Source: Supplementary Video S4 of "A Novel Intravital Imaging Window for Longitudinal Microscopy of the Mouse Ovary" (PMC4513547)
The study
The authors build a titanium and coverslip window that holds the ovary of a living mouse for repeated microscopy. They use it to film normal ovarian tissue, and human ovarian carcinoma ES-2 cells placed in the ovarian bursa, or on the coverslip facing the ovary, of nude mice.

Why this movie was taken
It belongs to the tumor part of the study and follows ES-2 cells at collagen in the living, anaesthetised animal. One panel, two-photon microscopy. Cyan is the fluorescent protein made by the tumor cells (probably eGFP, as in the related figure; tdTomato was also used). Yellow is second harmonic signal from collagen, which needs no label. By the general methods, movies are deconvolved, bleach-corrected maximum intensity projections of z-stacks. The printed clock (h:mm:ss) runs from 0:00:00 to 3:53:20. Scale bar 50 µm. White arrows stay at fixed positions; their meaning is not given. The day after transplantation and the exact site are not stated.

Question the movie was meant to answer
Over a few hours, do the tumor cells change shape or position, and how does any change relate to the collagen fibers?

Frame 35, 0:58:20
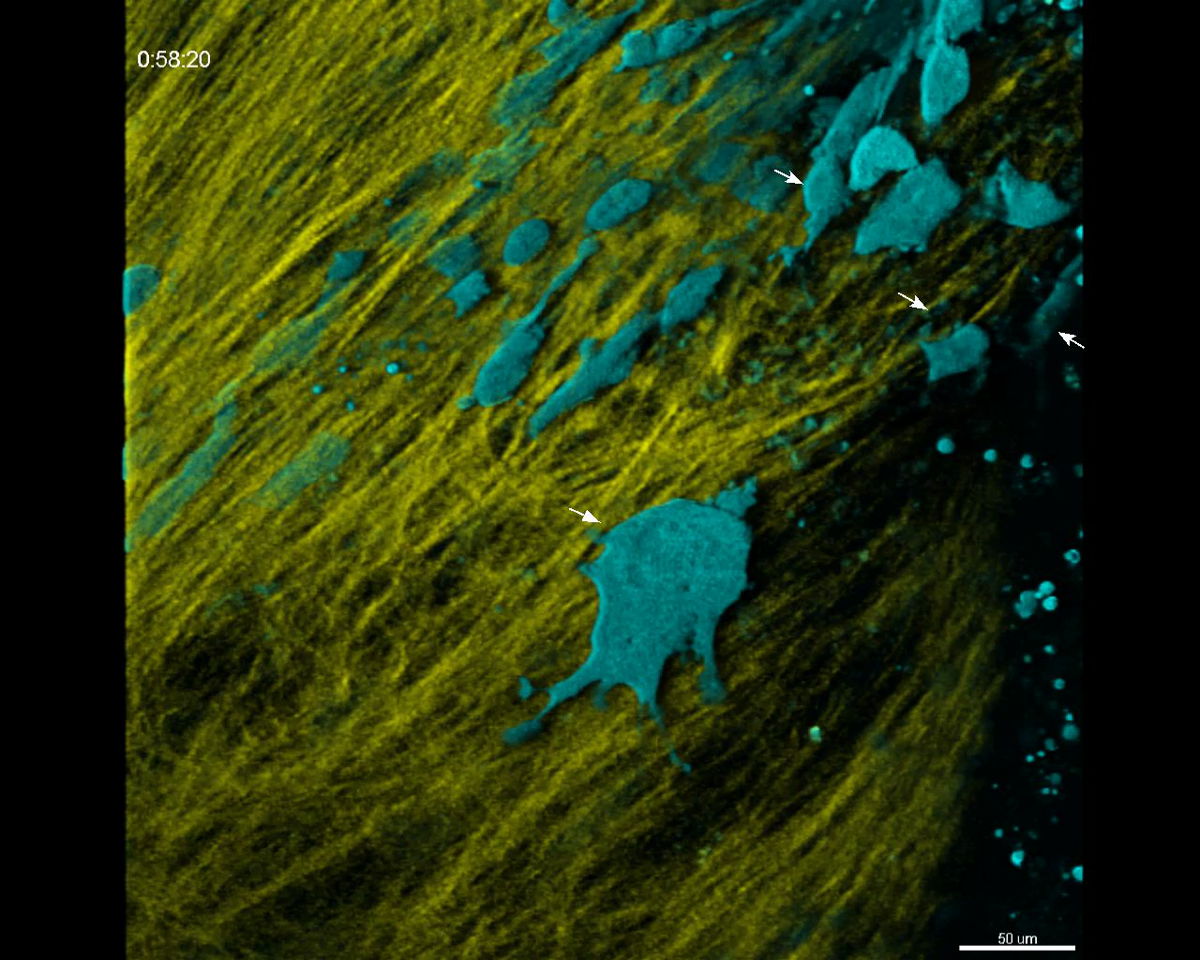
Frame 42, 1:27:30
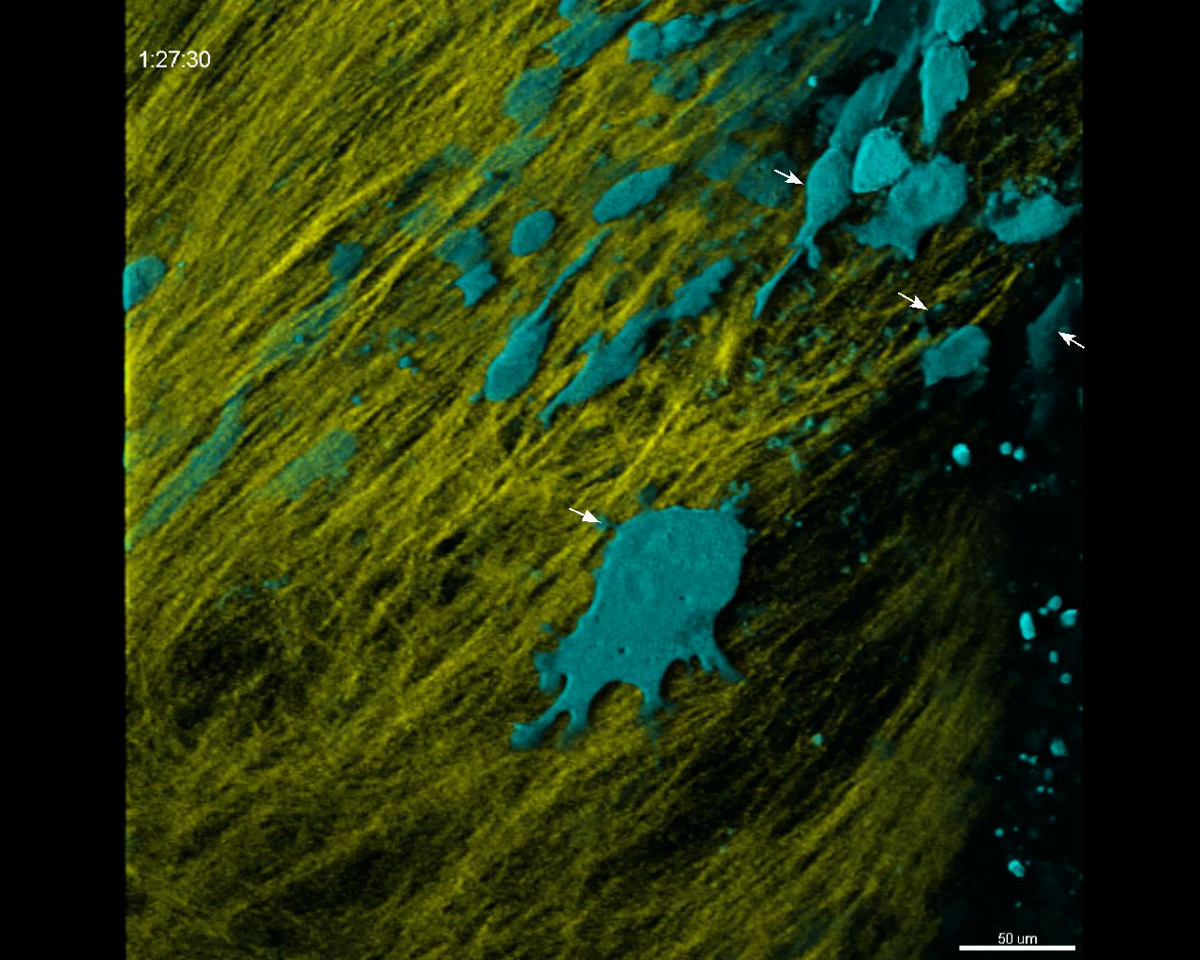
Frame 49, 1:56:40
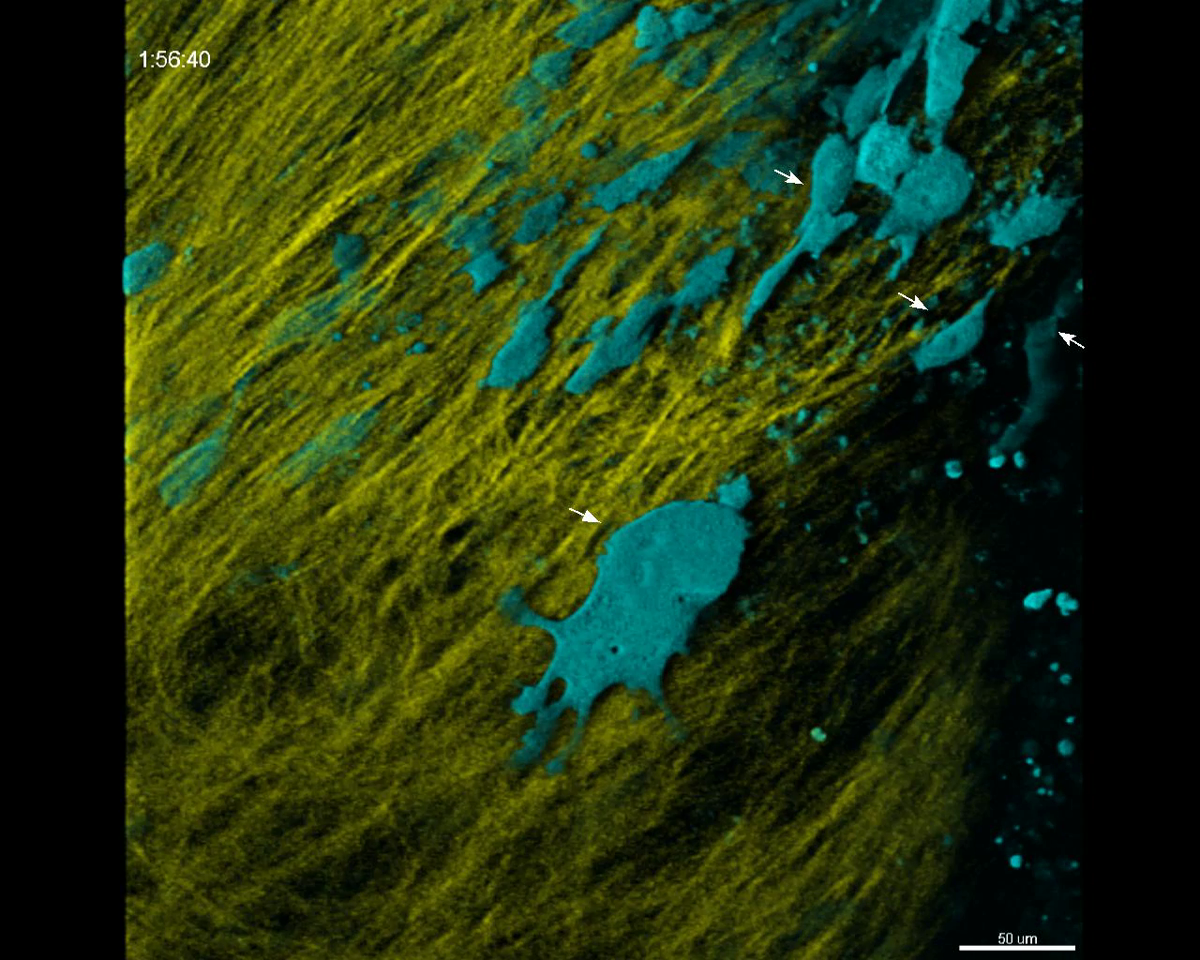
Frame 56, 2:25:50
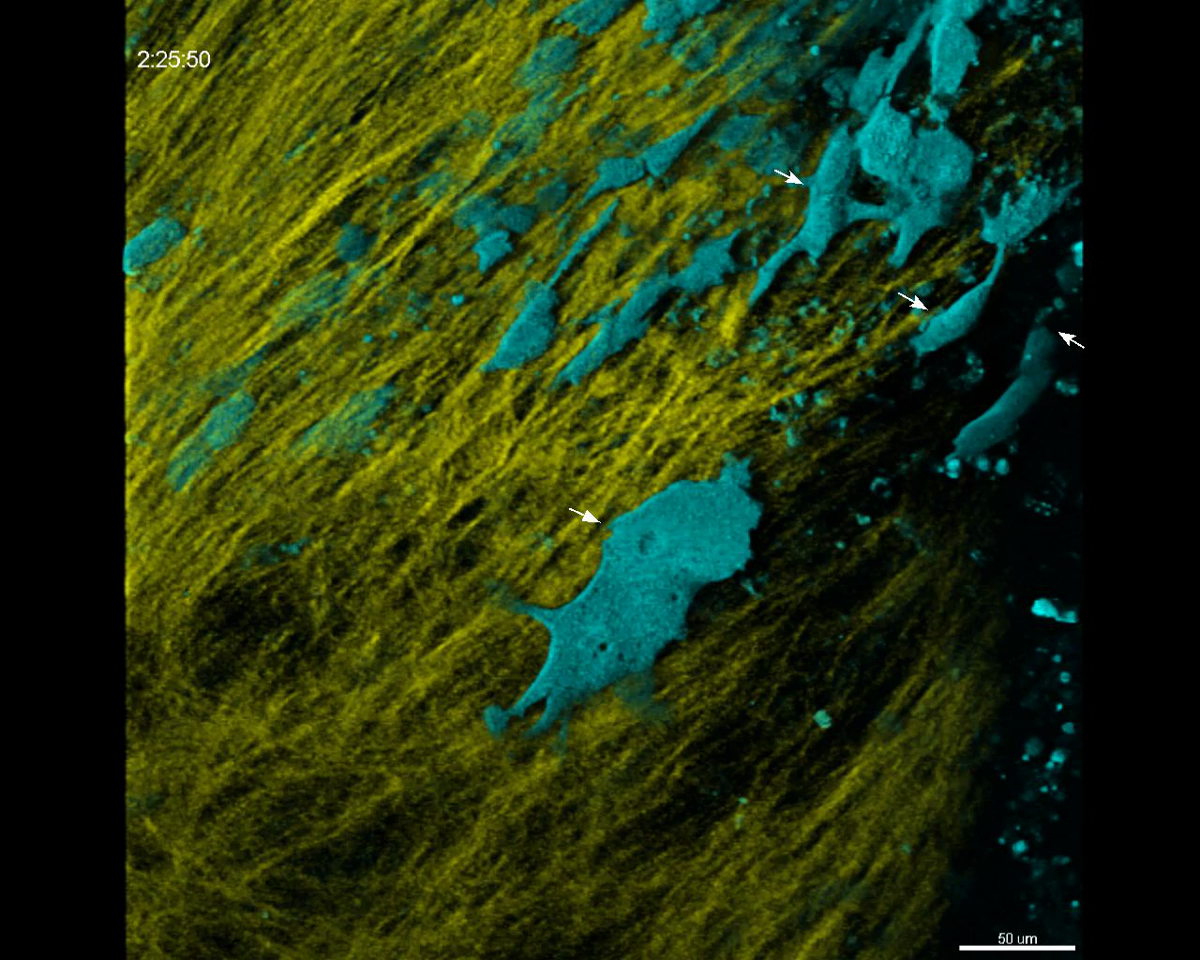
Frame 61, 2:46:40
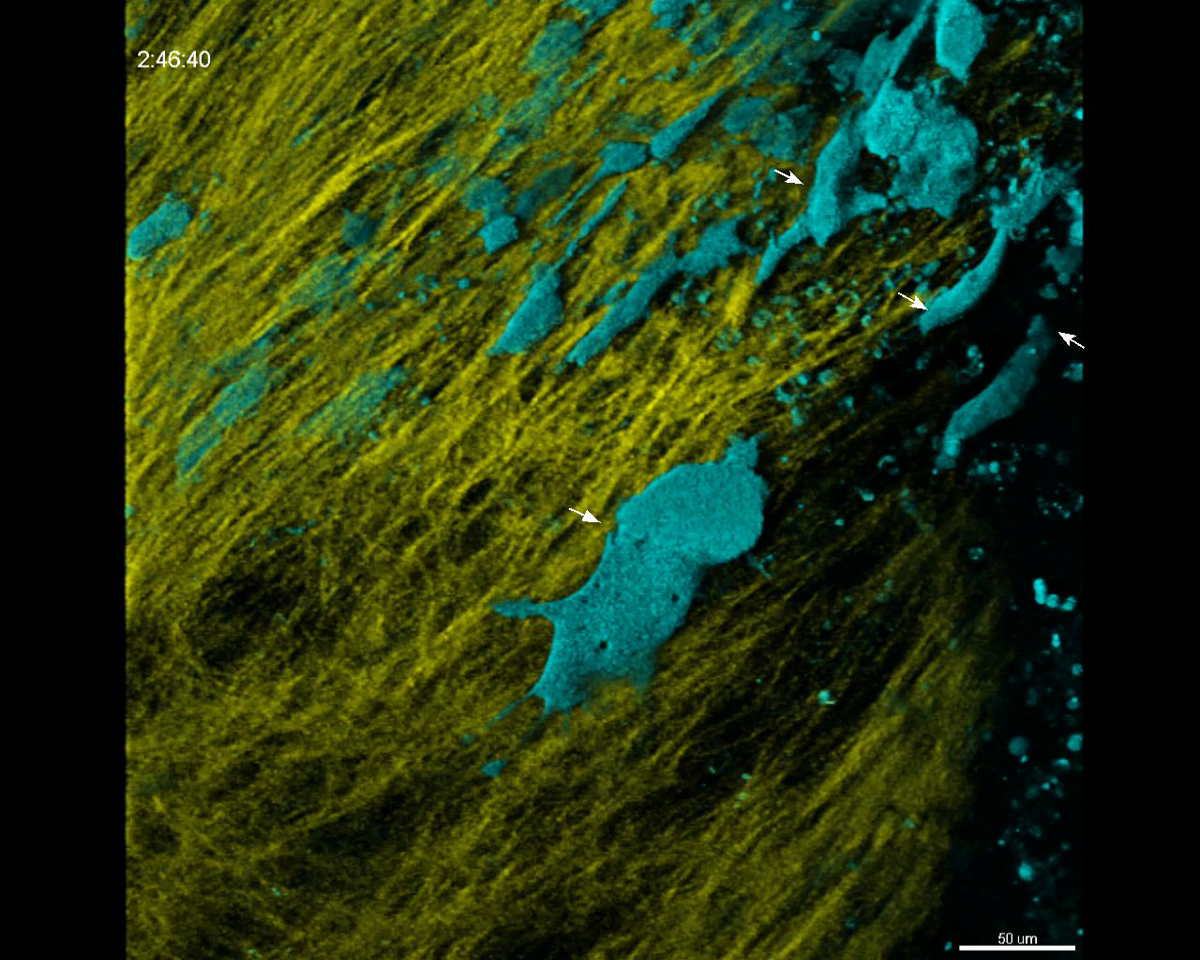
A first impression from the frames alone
Ring- and crescent-shaped labelled bodies of about leukocyte size collect among the margin fibers. Frames: many of the small labelled bodies are hollow rings or crescents, roughly 6–10 µm across by eye. They are faint early, clear by about 1:30 and denser after 2:25. They sit mainly in this patch and partly move with the fibers, unlike the loose spheres outside. Knowledge: nude mice keep macrophages, neutrophils and NK cells; a phagocyte holding tumor fluorescent protein around a dark nucleus, or label wrapped round an unlabelled cell, could look like a ring. Inference: this may be host leukocytes gathering and taking up tumor material. Apoptotic bodies, large vesicles or autofluorescent host cells also fit. Earlier notes treated these mainly as particles and did not use their shape or size.

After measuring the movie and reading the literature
Glowing rings were mostly there, then brightened
Small ring-shaped bodies beside tumor cells on a living mouse ovary mostly do not gather during the movie: 24 of 29 tracked bodies were already visible at the start and roughly doubled in displayed brightness, and they resemble naturally glowing host cells in another movie of the paper, though their identity was not tested.

What these bodies are cannot be settled here: there are no raw single-channel stacks, no host-cell or nuclear marker, and no tumor-free ovary filmed at the same wavelength. What follows separates what is seen from what is inferred.

Seen: small hollow bodies lie among the collagen fibers between the tumor cells. Of seven picked by eye, three are rings or open rings, three are arcs or crescents and one is a group of spots. The rings measure about 10-11 µm at their outer edge, while nine loose spheres nearby are solid. The first reader's shape description holds for these examples; the share of rings among all bodies was not counted.

'Collect' is not confirmed. Following tissue drift of about 29 µm, the same ring and cluster keep their places. Of 29 bodies picked late and tracked back, 24 stand above empty-collagen controls in the first four frames; these 24 brighten a median 2.2-fold, and the tracked bodies shift a median 2.7 µm relative to each other by frame 59. Five of 29 and some right-margin bodies may be late arrivals. One test went the other way: at rigid fixed positions only 10% were detected at the start, and the early pattern matched no better than shifted controls. Tissue deformation probably explains this, but it lowers confidence.

Inferred: these are probably host cells, some macrophage-like, seen by their own fluorescence around a dark nucleus. Video S2, which shows no labelled tumor cells, contains similar hollow and granular cells in the same 500-550 nm band, and its caption attributes them to macrophages. Two facts weigh against this. S2 used 740 nm and S4 880 nm, and S3, with S4's settings, shows no clear rings. Uptake of tumor protein by phagocytes therefore remains a serious rival, though no ingestion is seen.

The cause of brightening is also open. Histogram matching to the first frame, with noise relative to mean rising from 0.053 to 0.091 in the one large cell measured, suggests bleaching and raised gain late in the movie. But the bodies had already doubled by frame 49, when noise was flat, so uptake, light-induced autofluorescence or a focus change must add to it.

The leukocyte idea is plausible for identity and largely unsupported for gathering. The paper does not mention rings in S4, and Fig. 6b, cited with it, shows none, yet it describes this class of cell in S2 and Fig. 5. Label-free macrophage imaging is known elsewhere. What remains is modest: a caution that not every cyan object in this movie need be tumor.

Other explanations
1. Phagocytes holding tumor GFP (first reader), 25%. For: granules and shells fit; the early rise precedes the noise rise; S3's lack of rings under the same optics argues against autofluorescence alone. Against: no ingestion seen, and S2 shows similar cells without label. Cannot be separated here.
2. Tumor apoptotic fragments or vesicles caught in fibers, 15%. For: sessile; loose tumor-like spheres and S3 bead clusters. Against: measured bodies hollow where spheres are solid.
3. Influx of leukocytes during imaging as main cause, 7%. For: 5/29 not detected at start, late margin bodies, negative rigid test. Against: 24/29 detected at start.
4. Deconvolution or focus change as main cause, 3%. Against: nearby spheres stay solid. A slow z-shift could contribute to brightening: collagen correlation to the last frame is only 0.40 early.

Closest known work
PMC4513547 (opened, source): nearest. Autofluorescent granular host cells attributed to macrophages in S2, and stromal cells in Fig. 5. New here: only that similar-looking bodies lie in S4's cyan channel, mostly present from the start and brightening.
PMC8093439 (opened in passages): two-photon NAD(P)H/FAD imaging of macrophages in mouse dermis and pancreatic tumor; same principle, but other organs and with a macrophage reporter.
PMC7871415 (opened in passages): histogram-matching bleach correction with first frame as reference; explains processing only.
PMC10624656 (abstract only): lipofuscin-like autofluorescence confounds microglial engulfment readings; same pitfall, other tissue.
PMC4358226 (abstract only): tumor-derived tdTomato captured by lymph-node macrophages; supports uptake as a known possibility.

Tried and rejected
Rigid fixed-position test came out against 'present from the start' (10% detected; pattern correlation 0.14 against 0.14 shifted); replaced by per-body tracking because tissue deforms, a choice made after seeing it. Dim deep tumor cells as a gain control stayed at 45-48, but the intensity band used to select them forces this: not counted. Background percentiles in plain collagen are flat, which does not exclude non-linear gain at higher levels. S5 too coarse. Not possible here: raw channels, nuclear dye, host reporter, tumor-free ovary at 880 nm.

